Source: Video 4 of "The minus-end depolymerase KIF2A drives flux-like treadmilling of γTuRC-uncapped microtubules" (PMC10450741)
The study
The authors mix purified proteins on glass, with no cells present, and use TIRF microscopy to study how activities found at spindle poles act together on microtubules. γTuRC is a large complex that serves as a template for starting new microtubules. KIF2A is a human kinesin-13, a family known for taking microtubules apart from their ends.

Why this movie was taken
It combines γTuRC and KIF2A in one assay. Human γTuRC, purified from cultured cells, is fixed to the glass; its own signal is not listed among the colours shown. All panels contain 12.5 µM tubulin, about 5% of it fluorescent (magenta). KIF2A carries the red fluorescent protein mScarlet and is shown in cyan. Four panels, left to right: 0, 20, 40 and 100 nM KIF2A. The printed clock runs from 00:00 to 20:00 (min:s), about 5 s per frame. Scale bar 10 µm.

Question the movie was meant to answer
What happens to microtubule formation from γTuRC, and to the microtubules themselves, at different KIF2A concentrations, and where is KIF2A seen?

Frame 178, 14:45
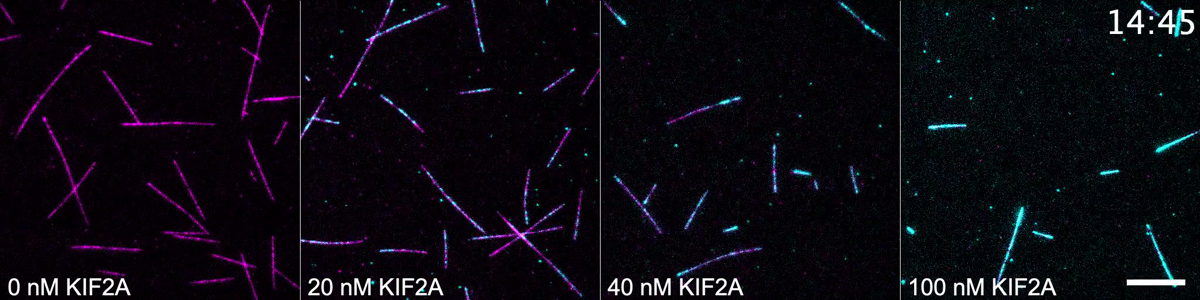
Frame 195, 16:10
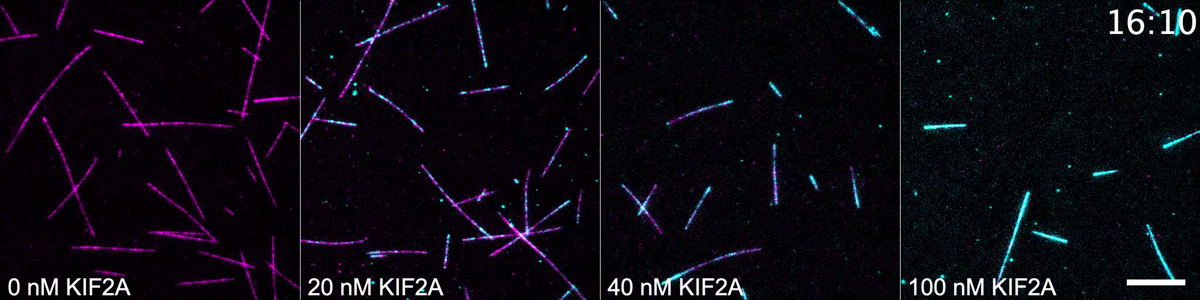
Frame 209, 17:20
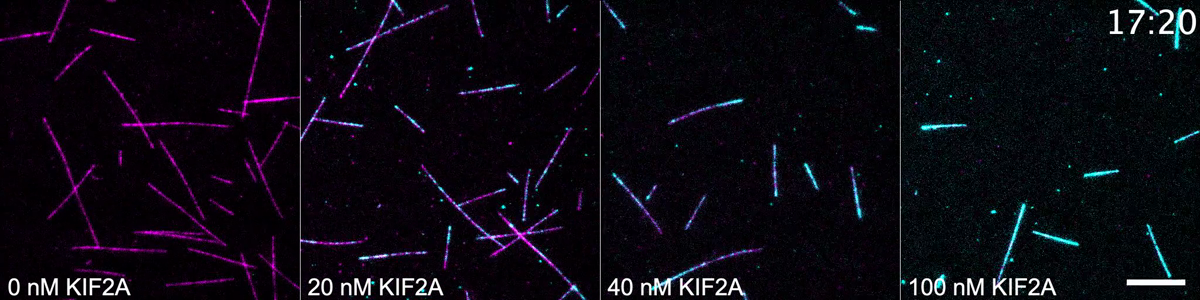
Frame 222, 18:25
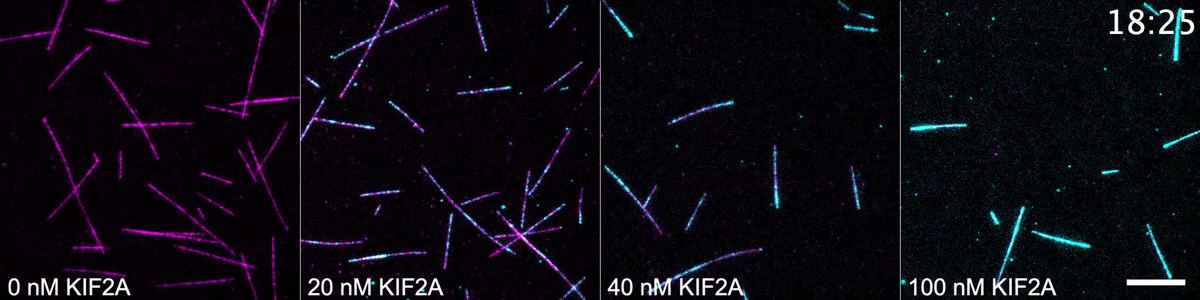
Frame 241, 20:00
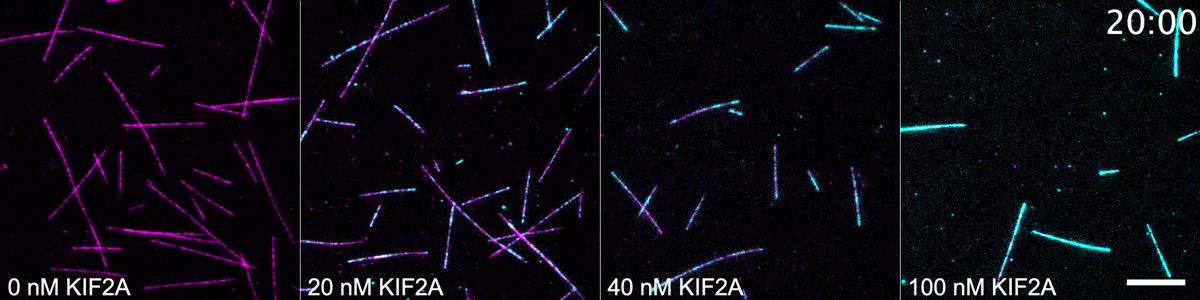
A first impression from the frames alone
A few microtubules grow long and fast under the KIF2A dose that keeps the field sparse. Seen: one 100 nM microtubule gains about 7 µm between 16:10 and 20:00, near 2 µm/min, while fully coated with KIF2A, and young rods nearby disappear. Kinesin-13s are known as end depolymerases, so a coated, steadily growing plus end is not the naive expectation. Inference: survival may depend on age or length, for example if nascent tubes are most vulnerable or if long lattice holds KIF2A away from the tip. Chance survival in a small sample is an alternative.

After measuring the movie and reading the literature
Shrinking microtubules often stop where they stopped before
In one field at the highest KIF2A dose, the few long microtubules grow at the normal speed and collapse often, but most collapses stop part-way, in 19 of 33 cases close to where the previous collapse stopped, so older stretches survive.

What cannot be tested comes first: these movies cannot show whether stopping needs KIF2A, γTuRC or surface contact, and the γTuRC check in Video 5 was inconclusive.

KIF2A is an end depolymerase, so a coated microtubule growing steadily in a sparse field looks odd. The observation is real. The lower-right microtubule at 100 nM grows from 6.4 to 14.1 µm between 16:10 and 20:00 at 31 nm/s, while short rods vanish. But this growth is ordinary: control microtubules grow at about the same speed, and the paper plots it as constant near 30 nm/s (Fig. 4G). Its 5.5-minute run is also expected among 49 growth phases.

Long or old microtubules do not avoid catastrophe: hazard is flat with age and does not fall with length. KIF2A is not visibly held away from the tip; at 40 nM it is brighter toward the plus end in 4 of 5 rods. The outcome differs. Complete loss followed 3 of 17 catastrophes from below 6 µm and 0 of 26 from above (p = 0.055). Mean loss per collapse is 1.9 µm, so long rods usually survive. Chance shrink lengths predict about 0.65 short-rod losses rather than 3, so extra vulnerability of young rods, the first reader's idea, stays open.

One feature goes beyond that. In 19 of 33 consecutive collapses, from 7 microtubules at 100 nM, shrinkage ended within 0.35 µm of the previous stop, against 27-29% expected without memory (p = 0.0004 and 0.0003). No single microtubule drives the correlation, though E gives 6 of the 19. Fourteen of 33 did not return to the site, and 40 nM is weaker (p = 0.036).

The pattern is not clearly special to KIF2A or γTuRC. Part-way stops occur at 0 nM, in one Video 5 microtubule, and in 5 of 14 collapses of seed-grown microtubules in Video 2. Surface pinning and stable lattice sites both fit; stops do not match surface KIF2A spots. Lattice islands that cause rescue and stabilisation by surface-bound kinesin are known.

Verdict: normal growth and raised catastrophe are in the paper. Survival by length is partly supported, mainly through rescue rather than fewer catastrophes. Recurrent stops are visible in Fig. 4C, but I found no analysis of them. Seen: one field, seven microtubules. Untested: cause, generality and role in spindles.

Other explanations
1. Chance survival, no memory: fully explains B's long run and mostly the loss/length pattern, but not recurrent stops. About 20% as the whole account.
2. Long/old rods have fewer catastrophes: not supported; hazard flat with age, not lower with length. About 5%.
3. Nascent rods are intrinsically more vulnerable once a collapse starts: not excluded; 3 losses seen vs about 0.65 expected. About 25%, compatible with the main reading.
4. Long lattice holds KIF2A away from the tip: not supported at 40 nM, where signal is higher toward the plus end in 4 of 5 rods (a, b, d, k; flat in f); 100 nM is near saturation and mixed. About 5%.
5. Cause of the memory, surface contact pinning old lattice: plausible, untested. Against one form: stop sites do not sit on pre-existing surface KIF2A spots (mean percentile 0.46, n = 41).
6. Cause of the memory, stable lattice sites (retained GTP tubulin, repaired defect, protofilament change): plausible, untested.
7. Artefact: unlikely for the sawtooth, which is plain in raw kymographs and the authors' own.

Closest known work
Nearest opened: PMC3260198 (passages): GMPCPP-containing lattice islands reproducibly cause rescue, more often when larger. Same: lattice sites that stop collapse. Differs: engineered islands, no γTuRC or kinesin-13. What is left as new is only the statistical recurrence of stop sites on γTuRC-nucleated microtubules with 100 nM KIF2A.
- PMC10450741 (source, opened): growth and catastrophe reported; stop-site recurrence and loss versus length not analysed.
- PMC7280788 (opened by passages): γTuRC-nucleated plus ends grow like seed-grown ones, 26.3 vs 26.8 nm/s; no KIF2A; passages returned contain no rescue analysis.
- PMC3921467 (opened by passages): GDP microtubules clamped to rigor kinesin shrink about 60 times slower; supports surface contact as a possible cause.
- PMC7280784, PMC13229199 (abstracts only): GTP-tubulin repair sites promote rescue.
- PMC8713758 (abstract only): lattice defects promote catastrophe; catastrophe rises with age.
- PMC12629592, PMC7617936 (abstracts only): MCAK at growing ends and in depolymerisation; no stop-site memory mentioned.

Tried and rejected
- Unusual growth speed: rejected (Fig. 4G).
- Unusually long growth run: rejected.
- Catastrophe falling with age or length: rejected.
- Stops at visible surface KIF2A spots: no enrichment.
- Stops at surface γTuRC in Video 5: inconclusive, colours confounded.
- Stopping as a γTuRC-only behaviour: weakened; 5 of 14 Video 2 collapses also stop above the seed. My first impression of about two was too low.
- Tracers in checks jumped to labels, crossing rods and spots; traces were cropped or dropped. A's early frames, B before frame 110, H and N were excluded from statistics. C's 48 nm/s in a check is scale-bar contamination.

